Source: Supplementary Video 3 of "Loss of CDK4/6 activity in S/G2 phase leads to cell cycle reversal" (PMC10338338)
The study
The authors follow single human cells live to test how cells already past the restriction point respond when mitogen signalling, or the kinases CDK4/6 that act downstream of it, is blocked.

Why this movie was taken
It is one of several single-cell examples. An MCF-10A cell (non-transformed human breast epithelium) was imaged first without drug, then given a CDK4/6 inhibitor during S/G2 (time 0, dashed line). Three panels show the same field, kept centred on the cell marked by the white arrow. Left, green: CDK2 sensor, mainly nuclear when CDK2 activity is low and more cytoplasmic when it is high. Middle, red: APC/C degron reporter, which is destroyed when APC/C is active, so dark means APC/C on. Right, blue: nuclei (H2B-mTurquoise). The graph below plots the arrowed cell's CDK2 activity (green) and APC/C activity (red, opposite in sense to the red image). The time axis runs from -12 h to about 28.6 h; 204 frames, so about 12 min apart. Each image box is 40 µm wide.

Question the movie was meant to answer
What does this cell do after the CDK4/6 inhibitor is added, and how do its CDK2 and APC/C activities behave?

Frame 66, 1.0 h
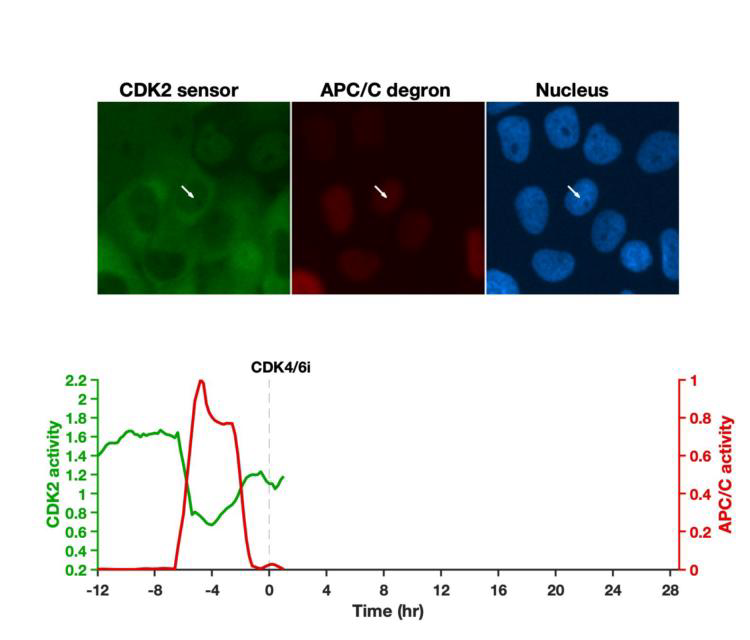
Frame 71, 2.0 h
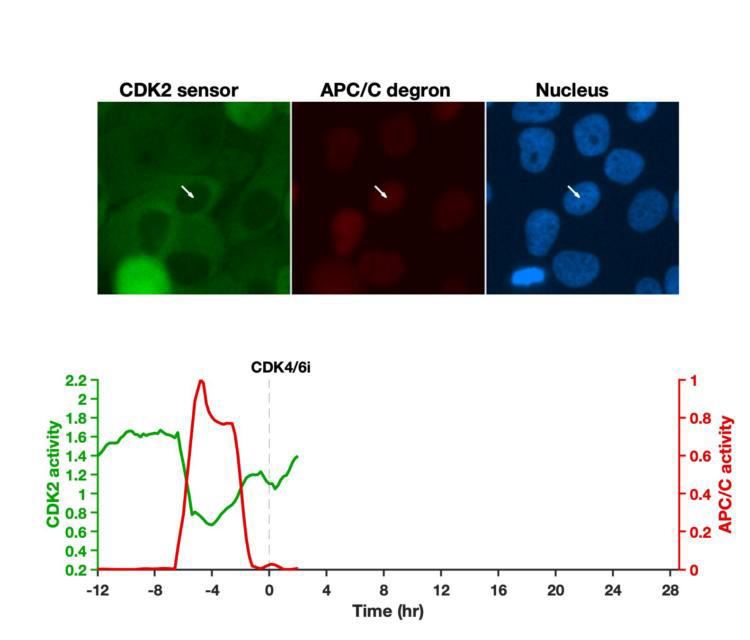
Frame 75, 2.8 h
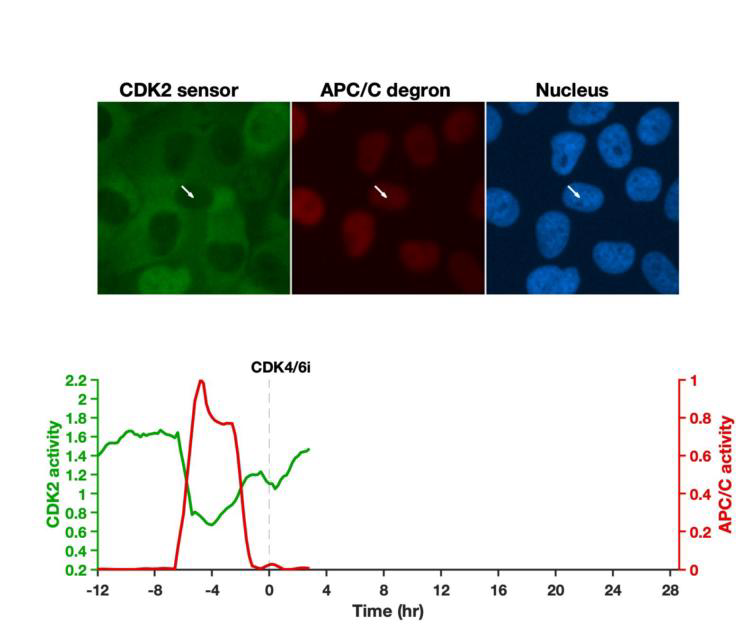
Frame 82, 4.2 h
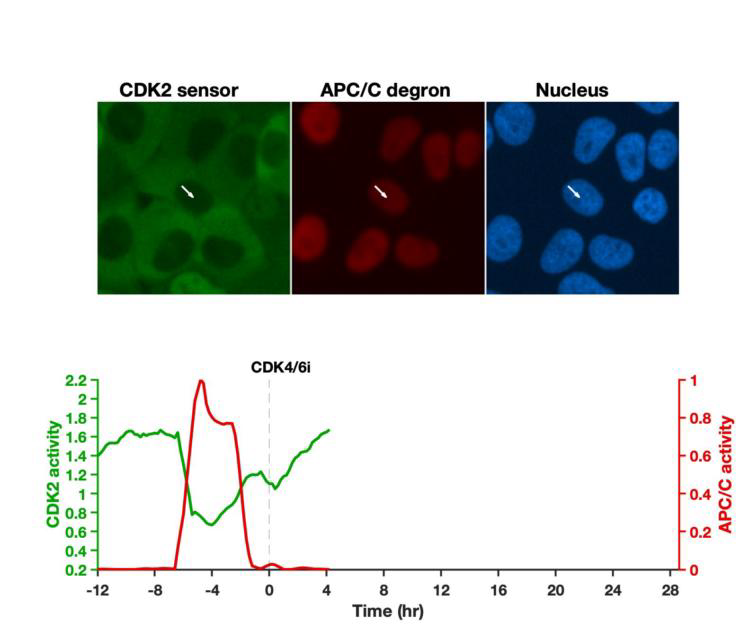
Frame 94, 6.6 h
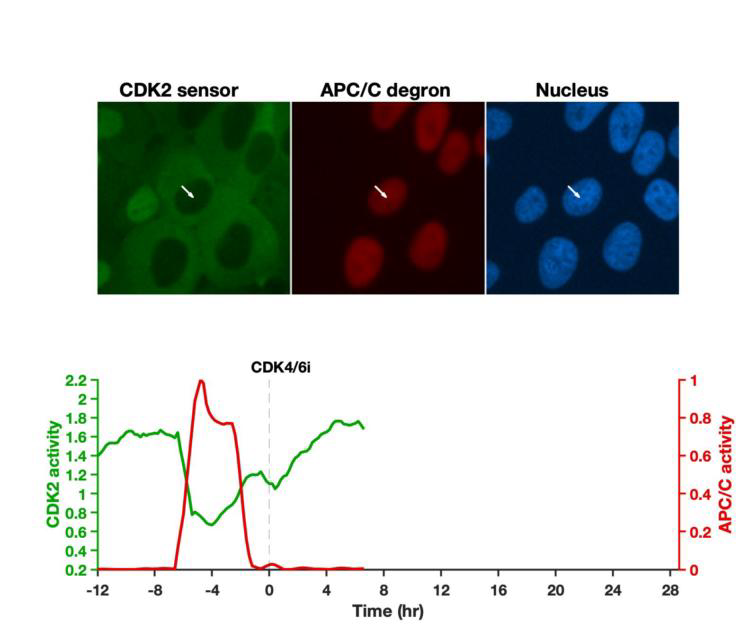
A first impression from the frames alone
CDK2 overshoots the mother's plateau under CDK4/6 inhibition, then collapses after a delay of about six hours. Seen: CDK2 rises from about 1.05 to 1.77 by 4.8 h, above the mother's level near 1.6. It holds until about 6.2 h, then drops to about 0.95 by 9 h in an uncondensed nucleus. Established: CDK2 was expected to sustain Rb phosphorylation past the restriction point. Inference: a long delay and a rather sharp onset look like a reserve crossing a threshold rather than immediate dependence on CDK4/6. The reserve could be cyclin A, E2F transcripts or phosphorylated Rb. Gradual p21 redistribution onto CDK2 is an alternative. The overshoot is unexplained, because simple loss of upstream input should not raise the peak.

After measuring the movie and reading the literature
Cell-cycle kinase outlasts the drug, then collapses
After CDK4/6 was blocked, this cell's CDK2 activity kept rising to an ordinary pre-division level, held for about six hours and then fell away without division, a delay the source paper already plots and explains by slow loss of leftover cyclin A2 protein.

Two tests that the finding needs cannot be run here: many treated and vehicle cells matched by cell-cycle age, and cyclin A2 in this cell. The one available vehicle lineage goes against the overshoot.

The arrowed daughter does keep raising CDK2 activity after the CDK4/6 inhibitor, from 1.07 to 1.74 by about 4.5 h, holds near 1.73 to about 6.3 h, and falls to 0.94 by 9 h without dividing. The sensor measured directly as cytoplasmic ring over nucleus gives the same course, and it visibly returns to an intact interphase nucleus. The same delayed fall occurs in both other treated cells that exit, MCF7 and U2OS, with nuclei that stay whole, and not in the DMSO lineage. That is 3 of 3 exiting cells, with delays that differ widely (below 0.6 at 11.8, 21.6 and 30.7 h).

The overshoot does not stand. The daughter exceeds her mother by about 7%, compared across an imaging break where brightness steps up. Of four treated cells two exceed their mothers, one only marginally, and two fall short; the DMSO cell exceeds hers, 1.70 against 1.59. Four of seven neighbour tracks in the treated well peak higher than this cell (tracks not checked by eye). A level near 1.7 is what a cell approaching mitosis normally reaches, as Fig. 2d and Extended Data Fig. 5a also show. The dip from which the rise was counted occurs in 5 of 5 movies, DMSO included, and is probably a handling effect (inference).

The paper plots this very cell in Fig. 1f and explains the delay: p107/p130 shut off cyclin A2 transcription within about 2 h, but the protein lasts about 12 h, so CDK2 stays high for 6-8 h before falling. Constitutive cyclin A2 rescues; Rb knockdown does not. Among the reader's reserves cyclin A2 is supported; phospho-Rb and E2F transcripts as timers are not. p21 redistribution is rapid in G1, and exit still occurs without p21.

Two things fit less neatly. CDK2 halves here faster than a 12 h half-life alone predicts, so feedback, a threshold, late proteolysis or sensor non-linearity must contribute; one trace cannot say which. And exiting U2OS cells start with less cyclin A2 on average, which does not predict a full-height peak. The mechanism in this cell is inferred. The nearest known work is the source paper itself, and nothing is left as new.

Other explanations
1. A real drug-induced CDK2 overshoot. For: 1.74 vs 1.65 in this cell and 1.55 vs 1.52 in Video 2. Against: reversed in 2 of 4 treated cells; the 1 DMSO cell does it too (1.70 vs 1.59) and its daughters' traces reach about 1.84. In this treated well the undivided, degron-positive neighbours have 5-frame peak ratios of 1.53, 1.67, 1.70, 1.79, 1.79, 1.90 and 2.03 against 1.77 for the arrowed cell, so 4 of 7 are higher (automatic track pieces, not checked by eye, and themselves treated, so they show only that this cell is not unusual). About 5%.
2. Imaging-break artefact. For: a dip at 0.3-0.9 h in 5 of 5 movies, DMSO included, steps at time 0 in 5 of 5, plate taken off the stage for drugging. Explains the dip to about 1.05 (about 90%) and perhaps part of the 7%; cannot explain the collapse, hours later.
3. p21 moving from CDK4 to CDK2. For: palbociclib does this in pre-S MCF-10A. Against: it is rapid there and p21 is degraded in S phase; the 4N exit state appears in p21-/- and p21-/- sip27 MCF-10A. About 3%.
4. DNA damage or spontaneous G2 exit. For: a known route. Against: about 1% of DMSO cells versus roughly 10% with CDK4/6i. No damage marker here. About 8%.
5. Phospho-Rb or E2F transcript reserve as timer. Against: Rb knockdown does not rescue; p-Rb falls together with CDK2. About 4%; feedback may still sharpen the fall.
6. Contamination of the ring by neighbours. Rejected: nuclear sensor rises on its own.

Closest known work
PMC10338338 (source, opened): same cell, same delay and collapse, cyclin A2 explanation. What it leaves unsaid is the daughter-versus-mother peak height, which the controls here show is ordinary, so nothing is left as new.
PMC8184839 (opened passages): palbociclib displaces p21 from CDK4 and lowers CDK2 rapidly in pre-S MCF-10A; differs in phase and speed.
PMC9546874 (opened passages): acute CDK4/6 inhibition reverses cell-cycle entry until CDK2 is high; concerns G1/S and finds Rb phosphorylation resistant at high CDK2, whereas here CDK2 is lost hours after that point.
PMC5418196 (opened passages): CDK activity persists after DNA damage until G2 exit with APC/C-Cdh1 activation; different trigger.

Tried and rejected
Neighbour contamination at frames 96-98 as cause of the fall: rejected. Background offset as cause of the rise: tested indirectly, mother/daughter gap survives offsets 0-20 but shrinks to about 1.5%. Hidden mitosis in Videos 4 and 5 (Video 4's APC/C spike at 20 h looked mitotic): rejected, the arrowed nucleus stays whole while a neighbour divides beside it at 20.2-20.6 h. Steps seen first in three movies were re-measured in Videos 4 and 5: present, but not in the same channels or direction. Neighbour comparison redone with linked tracks instead of pooled cell-frames. The digitiser averages overlapping daughters in Video 1, so the upper edge was used for granddaughters. Matched vehicle comparison across many cells and cyclin A2 in this cell: cannot be run on these files.

